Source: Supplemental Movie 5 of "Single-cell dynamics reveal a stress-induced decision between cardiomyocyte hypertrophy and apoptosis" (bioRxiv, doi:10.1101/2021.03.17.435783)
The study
The authors film cultured neonatal rat cardiomyocytes by automated live microscopy and follow single cells under different drugs, to ask how growth (hypertrophy) and death (apoptosis) are related in individual cells.

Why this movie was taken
It shows the 100 µM dose in an isoproterenol (β-adrenergic agonist) dose series; companion movies show vehicle (DMSO) and 10 µM. Left: merged raw Hoechst (blue, nuclei) and eGFP (green, cell shape and protein synthesis; lentiviral, CMV promoter, not specific to cardiomyocytes). Middle: automated segmentation, with white outlines of GFP-positive cells and coloured, numbered nuclei for tracking. Right: fluorescent annexin V (yellow, apoptosis marker) and propidium iodide (PI; magenta, enters when membranes become permeable), with cell outlines in white. Widefield, 10× objective, one image per hour for 48 h; no clock is printed. Scale bar 100 µm.

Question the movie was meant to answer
Under 100 µM isoproterenol, how do cell size, GFP signal, annexin V and PI change over 48 h, and do individual cells differ?

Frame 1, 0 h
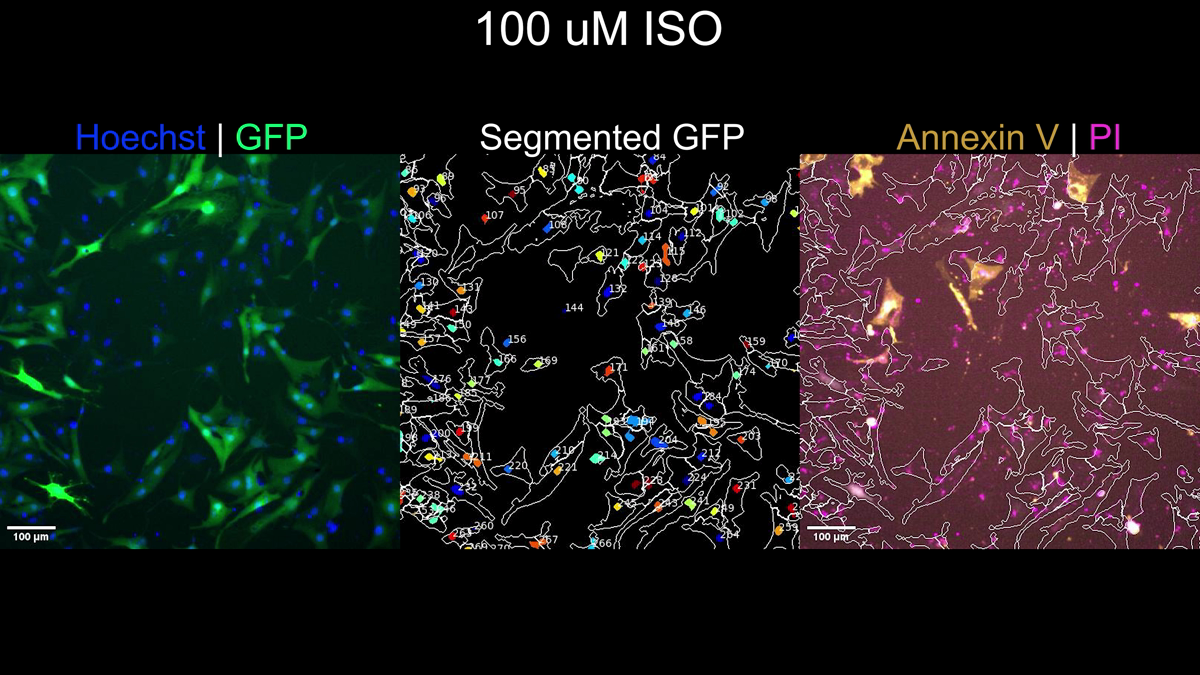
The system is a culture of neonatal rat heart cells, mostly cardiomyocytes by design, probably with some fibroblasts that the CMV-driven GFP cannot tell apart. Neonatal myocytes soon lose most of their ability to divide, so they grow mainly by making protein and enlarging. In other work, isoproterenol acts through β-adrenergic receptors, Gs, cAMP and PKA to raise calcium cycling and contractility. Sustained signalling can drive hypertrophy, but excess calcium, CaMKII activity and oxidative stress can trigger mitochondrial apoptosis. The experiment asks which way each cell goes at 100 µM. Annexin V reports phosphatidylserine exposed on the cell surface, or reached inside a leaky cell, and PI reports membrane failure.

At the start, most GFP-positive cells are spread, spindle-shaped or polygonal and attached, with GFP levels that differ widely, probably through viral dose as well as synthesis. The GFP-poor central area still holds many nuclei, so untransduced or weakly expressing cells live there unoutlined. A few cells already carry strong annexin V, some of them in that GFP-poor area, so some injury probably predates any drug effect. Faint PI spots are widespread, but with such raised background they do not establish widespread death. This frame is the baseline for later change.

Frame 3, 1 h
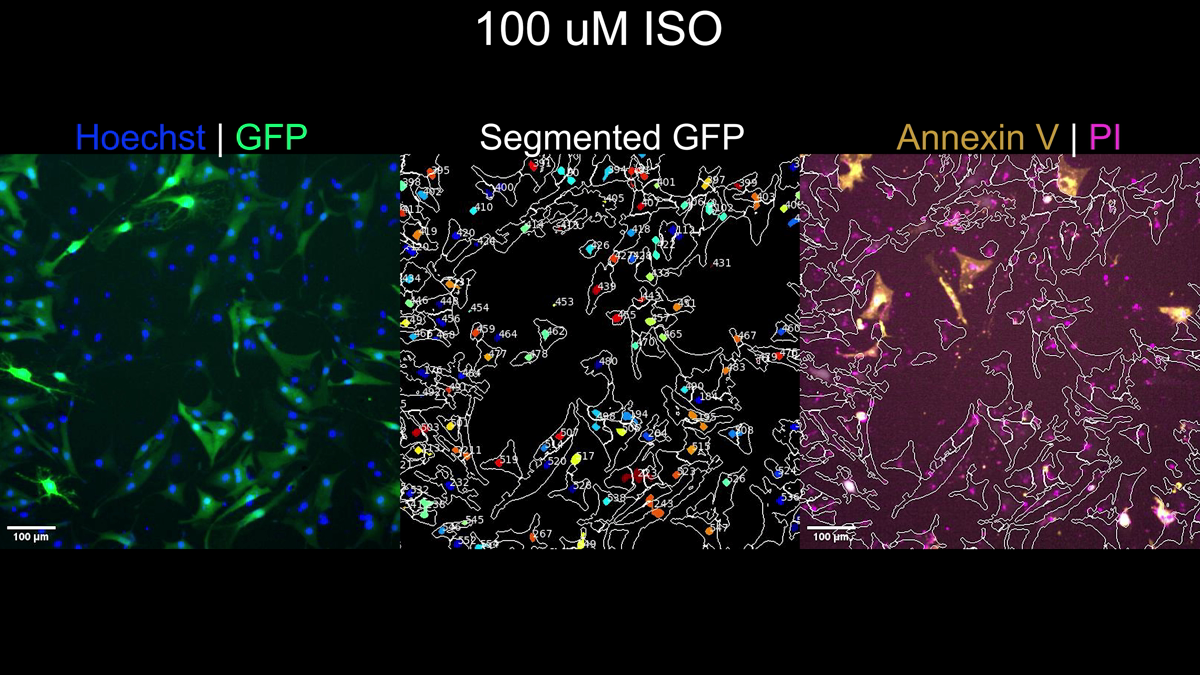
Most cells have not visibly changed fate after an hour. This fits known timing: β-adrenergic cAMP/PKA signalling starts within minutes, but hypertrophic protein accumulation takes many hours. The strongly annexin V-positive cells in the GFP-poor area keep their shape and label, supporting injury that predates the drug.

The very GFP-bright cell at the lower left draws in its body, leaving thin, spiky processes, and its signal in the annexin V/PI channels brightens with it. It is contracting its cytoskeleton or losing adhesion. Death cannot be read from the label, because every very GFP-bright cell carries a similar cell-shaped haze there, so GFP bleed-through from a rounder, thicker cell is the likely source. A better death candidate lies near the lower right, where another cell or cluster that carried no strong label at 0 h is now strongly annexin V- and PI-positive. With so little time at the drug, neither change can be pinned on isoproterenol.

A newly outlined cell in the central gap probably crossed the GFP detection threshold, and the mostly renumbered nuclei are tracking reassignments after a small shift of the field, so neither shows growth or division.

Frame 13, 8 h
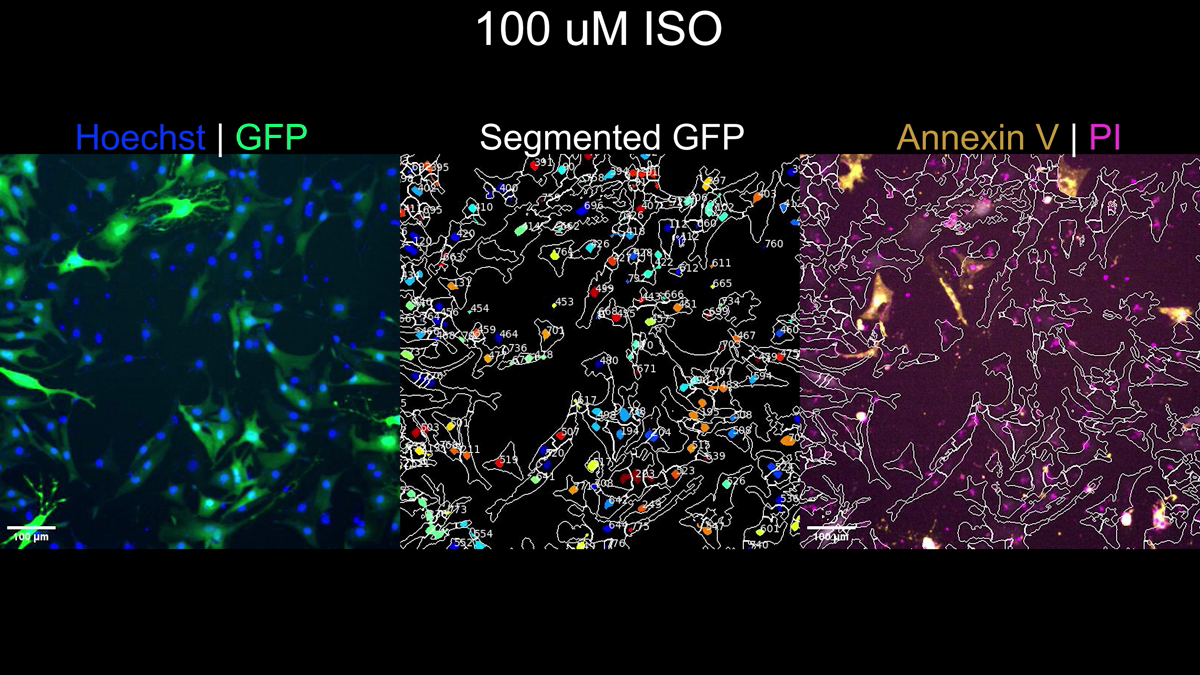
Over these hours the clearest responses are motility and spreading of the GFP-bright cells, with one new death at the edge rather than a wave. The very GFP-bright cell at the lower left spreads again into a star shape by about 3 h, then elongates and crawls toward the field edge, leaving thin processes and beads behind, while its annexin V/PI haze fades. Its contraction was therefore reversible.

A cell at the lower edge takes the opposite path. It is spread and dimly GFP-positive at 2 h, breaks up at 3 h, and by 4 h is a compact GFP- and Hoechst-bright body with strong annexin V. Its GFP is lost only by 7 h. Shrinkage and phosphatidylserine exposure well before cytosol leaks is the order expected in apoptosis.

Other GFP-bright cells, at the left edge and upper left, also extend, shift and reshape. Such travel fits fibroblast-like cells better than well-anchored myocytes, but identity is unmarked. These bright cells account for most of the GFP rise: the very bright area about doubles from 1 to 8 h, while stationary cells typically keep the same GFP and shape. That is not a general growth response, and added outlines partly reflect threshold crossing. The older annexin V-positive cells and the lower-right cluster persist, so any drug-driven apoptosis is not yet widespread.

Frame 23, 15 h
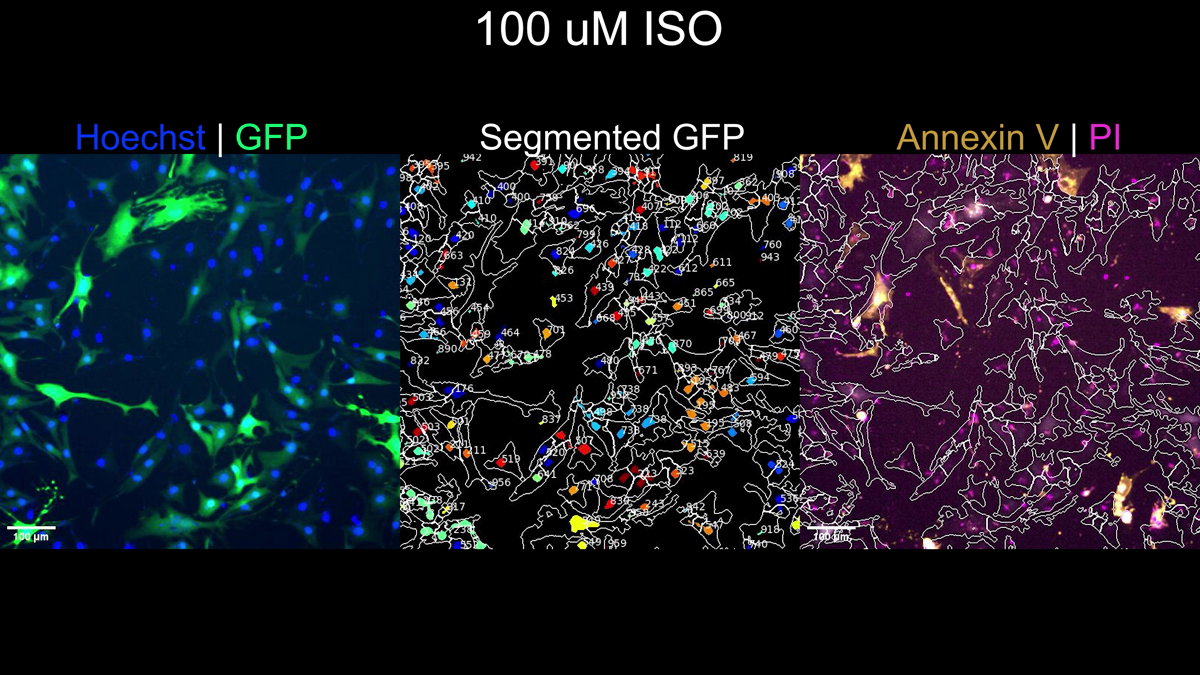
Cells are now taking different paths, and apoptosis-like deaths continue one by one. In the lower right, beside the older positive cluster, a cell becomes annexin V-positive over its whole body by about 12 h while still attached and GFP-positive. Its GFP is gone by about 14 h, and the label draws into a smaller, brighter body that persists. Phosphatidylserine exposure before loss of cytosolic GFP fits apoptosis with later membrane leakage. At 15 h a dim cell near the upper left edge gains annexin V in the same way. The timing allows a β-adrenergic effect, but two cells, one beside earlier injury, cannot prove it.

Elsewhere, the GFP-bright cell at the left edge pushes a long process into the central gap, its tip forks near 13 h, and its body follows. The upper-left cell crawls toward the field's centre-left, trailing a thin tail. A spindle cell in the gap is rounded by 11 h and respreads by 15 h without lasting annexin V, so rounding is again reversible; mitosis is possible, but no daughters are resolved.

The broad upper GFP-bright cells brighten and spread, compatible with growth or continued transgene accumulation. Most neighbours change little.

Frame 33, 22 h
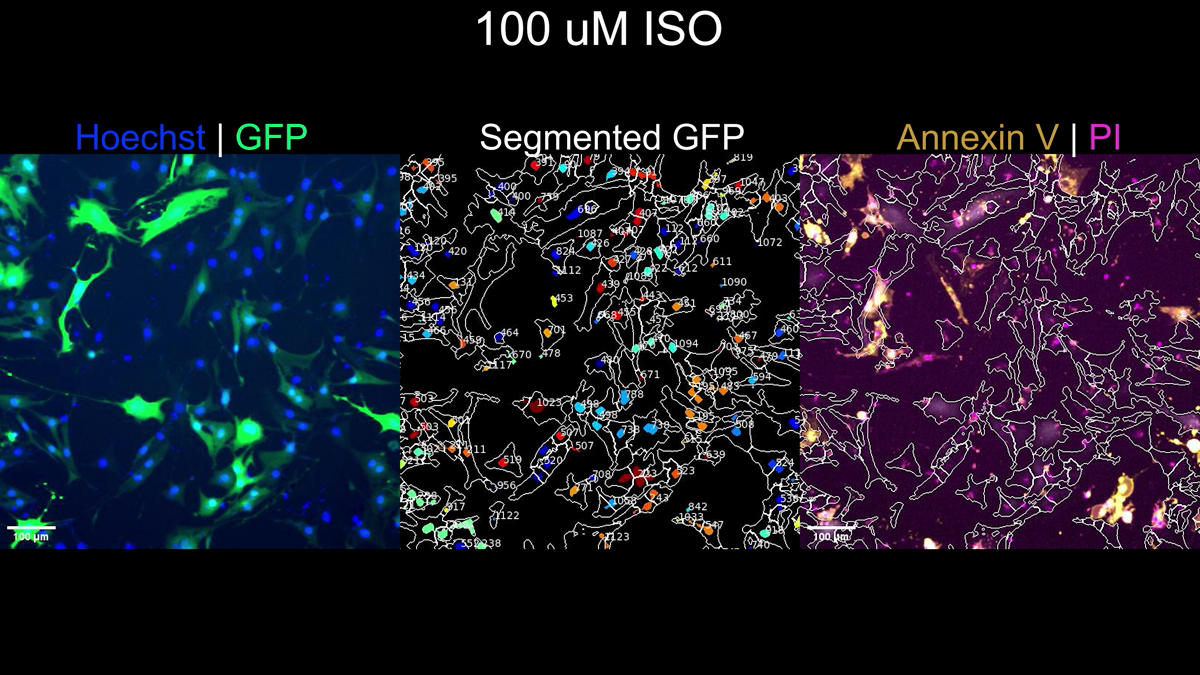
Death is now reaching more cells, still scattered and mostly in an apoptotic order. Near the upper left edge, the dim cell that had gained annexin V condenses into a small bright body by about 17 h. Its neighbour then breaks into GFP-positive and Hoechst-stained specks at about 17 to 18 h, with strong annexin V by 19 h. A cell lower on the same edge repeats this at 21 to 22 h. At the right edge, a GFP-bright cell pulls in its sheet, rounds, and turns strongly annexin V-positive at about 16 h, yet keeps its GFP until 19 h before losing it by 20 h. Its membrane therefore probably held for hours after phosphatidylserine was exposed. An annexin V-positive body also appears beside the upper-left GFP-bright cell, probably a GFP-poor neighbour, and label extends around the older clusters. The timing fits sustained β-adrenergic stress, but ordinary culture death could also do this.

Survivors keep migrating: the left-edge cell crosses the gap, its body catching up with its leading process while a thin tail stretches behind, and the upper-left crawler extends down the left side of the gap. One upper GFP-bright cell retracts its frayed margins, leaving beads, and becomes compact, so its brightness may partly reflect thickening rather than growth. Most neighbours change little.

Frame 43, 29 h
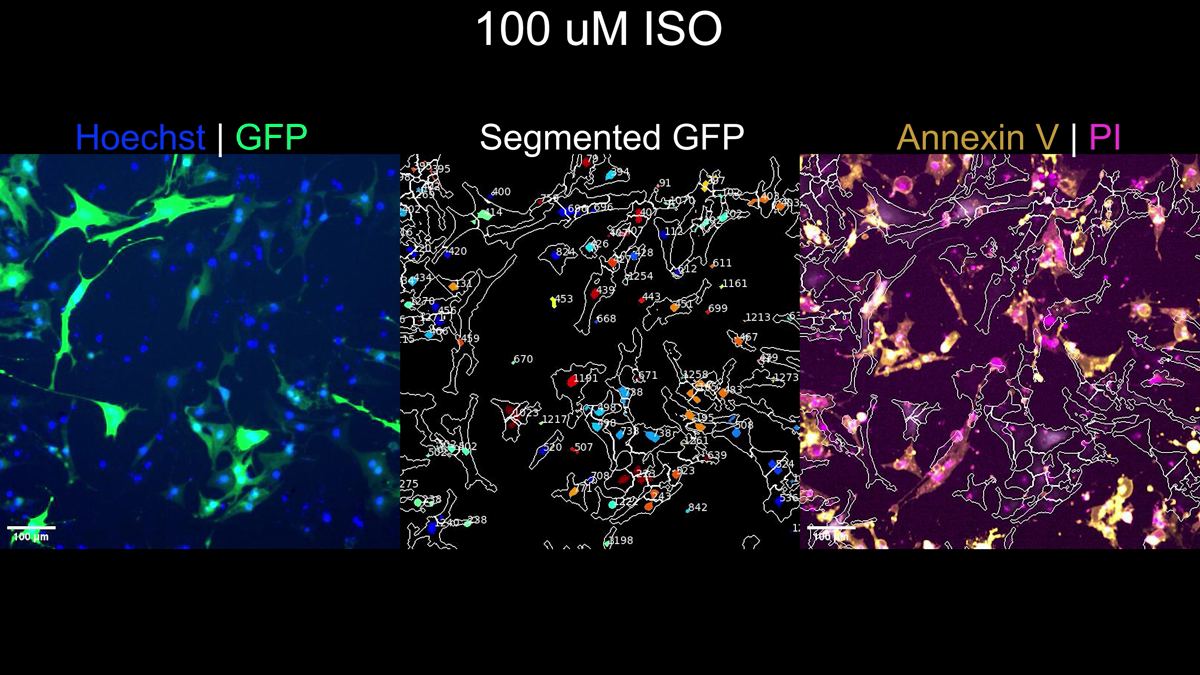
Death now speeds up from scattered losses to many cells within a few hours: nuclei sites with bright annexin V or PI rise from about a quarter at 26 h to about two fifths at 29 h. One annexin V-positive patch in the central gap strengthens and extends by about 24 h. From 27 h, lower-centre cells show bright PI in their nuclei, followed by annexin V along their bodies by 28 to 29 h. Similar positives appear through the centre-right and upper right. Early PI implies membranes are failing close to, or even before, phosphatidylserine exposure, unlike the annexin V-first deaths before. Hourly images still cannot separate rapid secondary necrosis from primary necrosis. Several dim GFP cells in these areas also lose their outlines, probably as GFP leaks out, so later size averages would favour survivors.

Neighbours now often die together. Sustained β-adrenergic calcium and oxidative stress could bring them to a shared threshold, but a common culture stress remains possible.

The GFP-bright crawling cells mostly survive: the upper pair respread, the upper-left crawler stretches further along the left of the gap, and the cell that crossed the gap settles into a compact, star-shaped body. If they are fibroblasts, which is a guess, myocytes may be selectively vulnerable.

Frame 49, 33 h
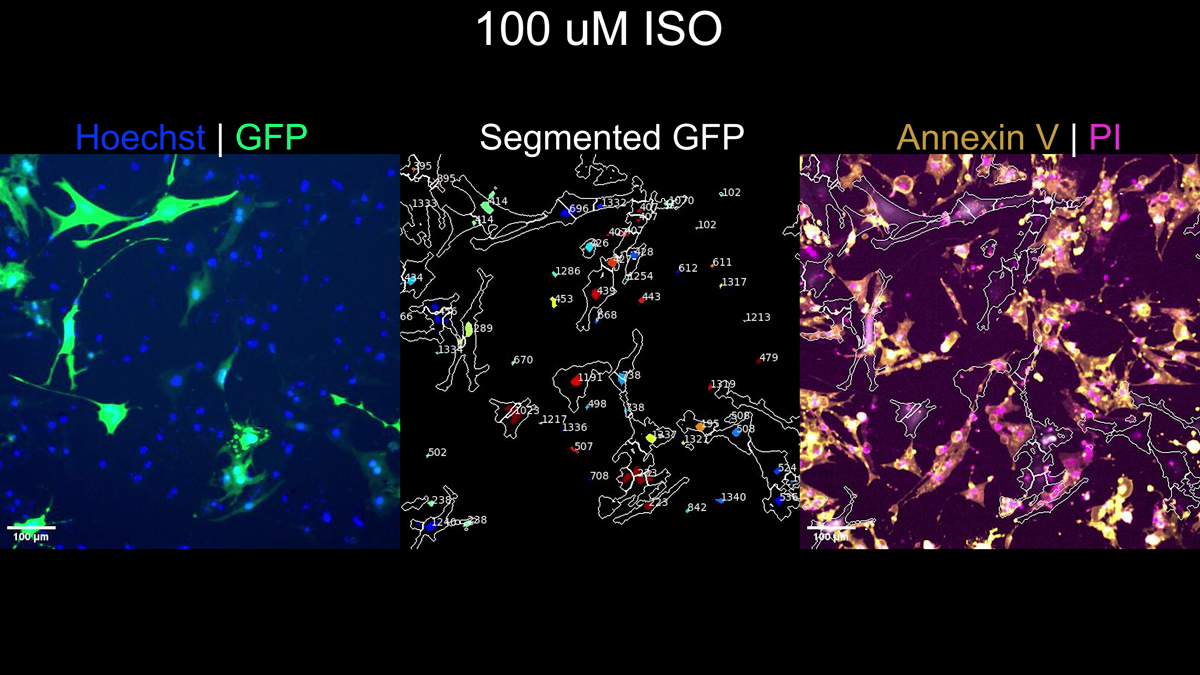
Death now becomes the dominant outcome, and it moves into the GFP-positive cells. Most GFP-poor sites already carried annexin V or PI by 29 h; among GFP-positive ones the share rises from about a third to nearly two thirds by 33 h. In the centre-right group, GFP disappears by 30 h as PI brightens, and annexin V strengthens over the next hours. Much of the right and lower-left outlined population follows. Hoechst-stained nuclei often remain where outlines vanish, so many bodies stay attached while GFP probably leaks through failed membranes. PI leading annexin V again suggests rapid membrane rupture, with annexin V then binding inner-leaflet lipid. Regulated necrosis, perhaps through calcium-driven mitochondrial permeability transition, is plausible but untested.

Bright GFP is not full protection, and routes differ within one cluster. In the GFP-bright lower-centre cluster, the lowest members fragment with annexin V from about 30 h and stain for PI by 32 h. A side member loses GFP and gains PI at 32 h, before annexin V builds. The brightest member turns ragged and beaded by 33 h but still holds GFP. The upper pair stays spread with little annexin V, and the upper-left crawler shifts its body away from its thinning, beaded upper process. Migration therefore continues amid dying neighbours, again suggesting that cell type or state sets vulnerability.

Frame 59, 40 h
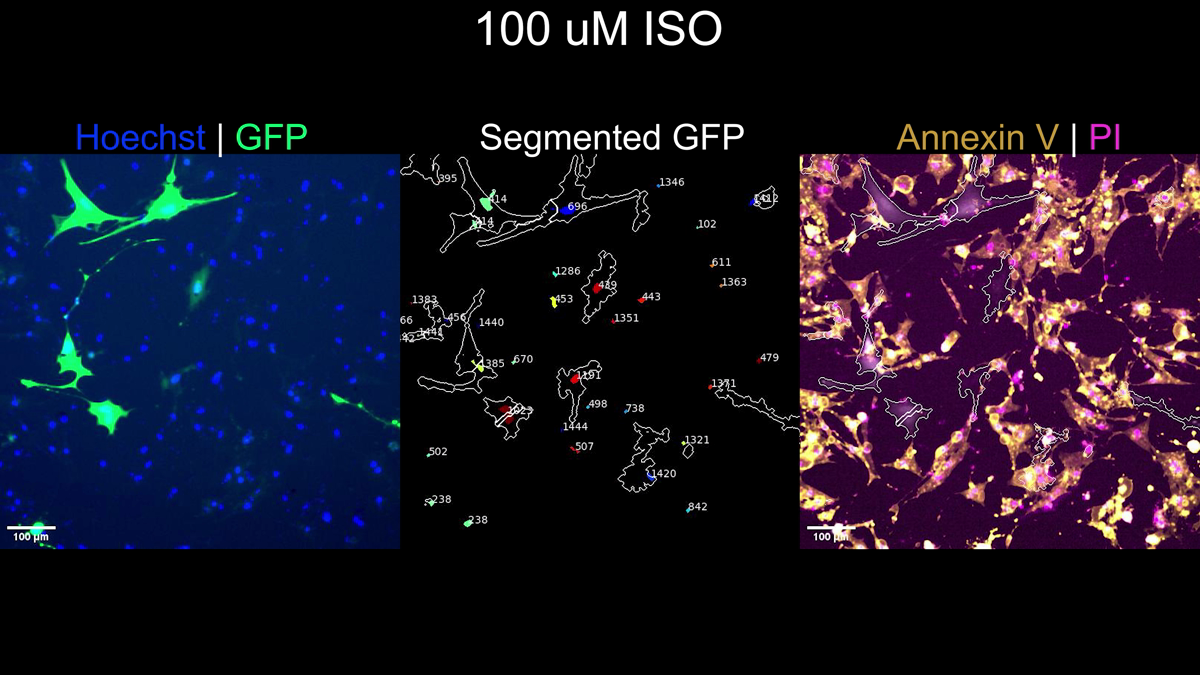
The death wave is running out of susceptible cells, and most remaining vulnerable GFP-positive ones are now failing. In the upper-left corner, one GFP-bright cell turns granular at 34 h and loses its GFP by 35 h as PI appears; its neighbour follows by 37 h, and annexin V dominates later. This repeats the rupture-first order. In the ragged lower-centre cluster, several members lose GFP by 36 h with bright PI, and the last beaded one by about 38 h, so its collapse was terminal. A spindle cell above it differs: it condenses into a small GFP-bright bead by 34 h and holds its GFP until about 39 h, then loses it at 40 h as PI appears. That looks more like apoptotic shrinkage followed by leakage.

The upper pair and the compact star-shaped cell that crossed the gap stay GFP-bright with little annexin V. The dim central spindle cell that rounded and respread earlier also persists without clear label, so low GFP does not by itself mark vulnerability. The upper-left crawler draws its body down while its upper process breaks into beads. This could be tail retraction or early injury. The bright label over its body lies at least partly where annexin V-positive bodies were already attached before it arrived. No survivor clearly enlarges, so hypertrophy is not evident here.

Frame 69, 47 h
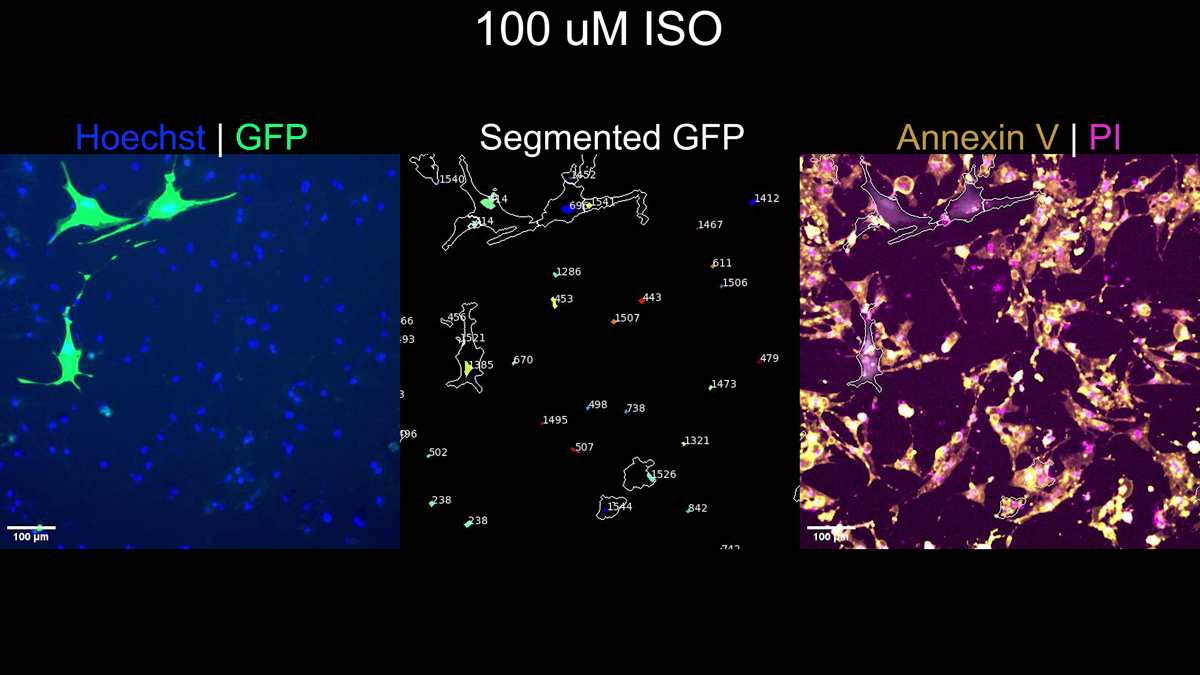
Death now reaches two cells I had counted as survivors, so their survival was only a delay. The compact star-shaped cell, which had crossed the gap earlier, shrinks abruptly at 42 h, leaving frayed GFP-positive remnants around a rounded body. It still holds GFP at 43 h without strong annexin V. By 44 h it has lost nearly all its GFP, leaving a small body that becomes bright for annexin V and PI. Collapse with the cytosol kept for at least another hour looks more like apoptosis followed by leakage than immediate rupture. The dim central spindle cell keeps its shape until 46 h, then loses GFP by 47 h as a PI spot appears at its position, again without clear prior annexin V. Such abrupt GFP loss fits membrane rupture. The GFP-bright process at the right edge also vanishes by 42 h.

The upper-left crawler keeps its bright GFP and its side process, and from about 46 h it pushes out another small process from its lower end. It is therefore still reshaping, which argues for a living cell, though early injury remains possible. The upper pair barely changes. These three remain, without clear enlargement: heterogeneity lies mainly in when, how and whether cells die.

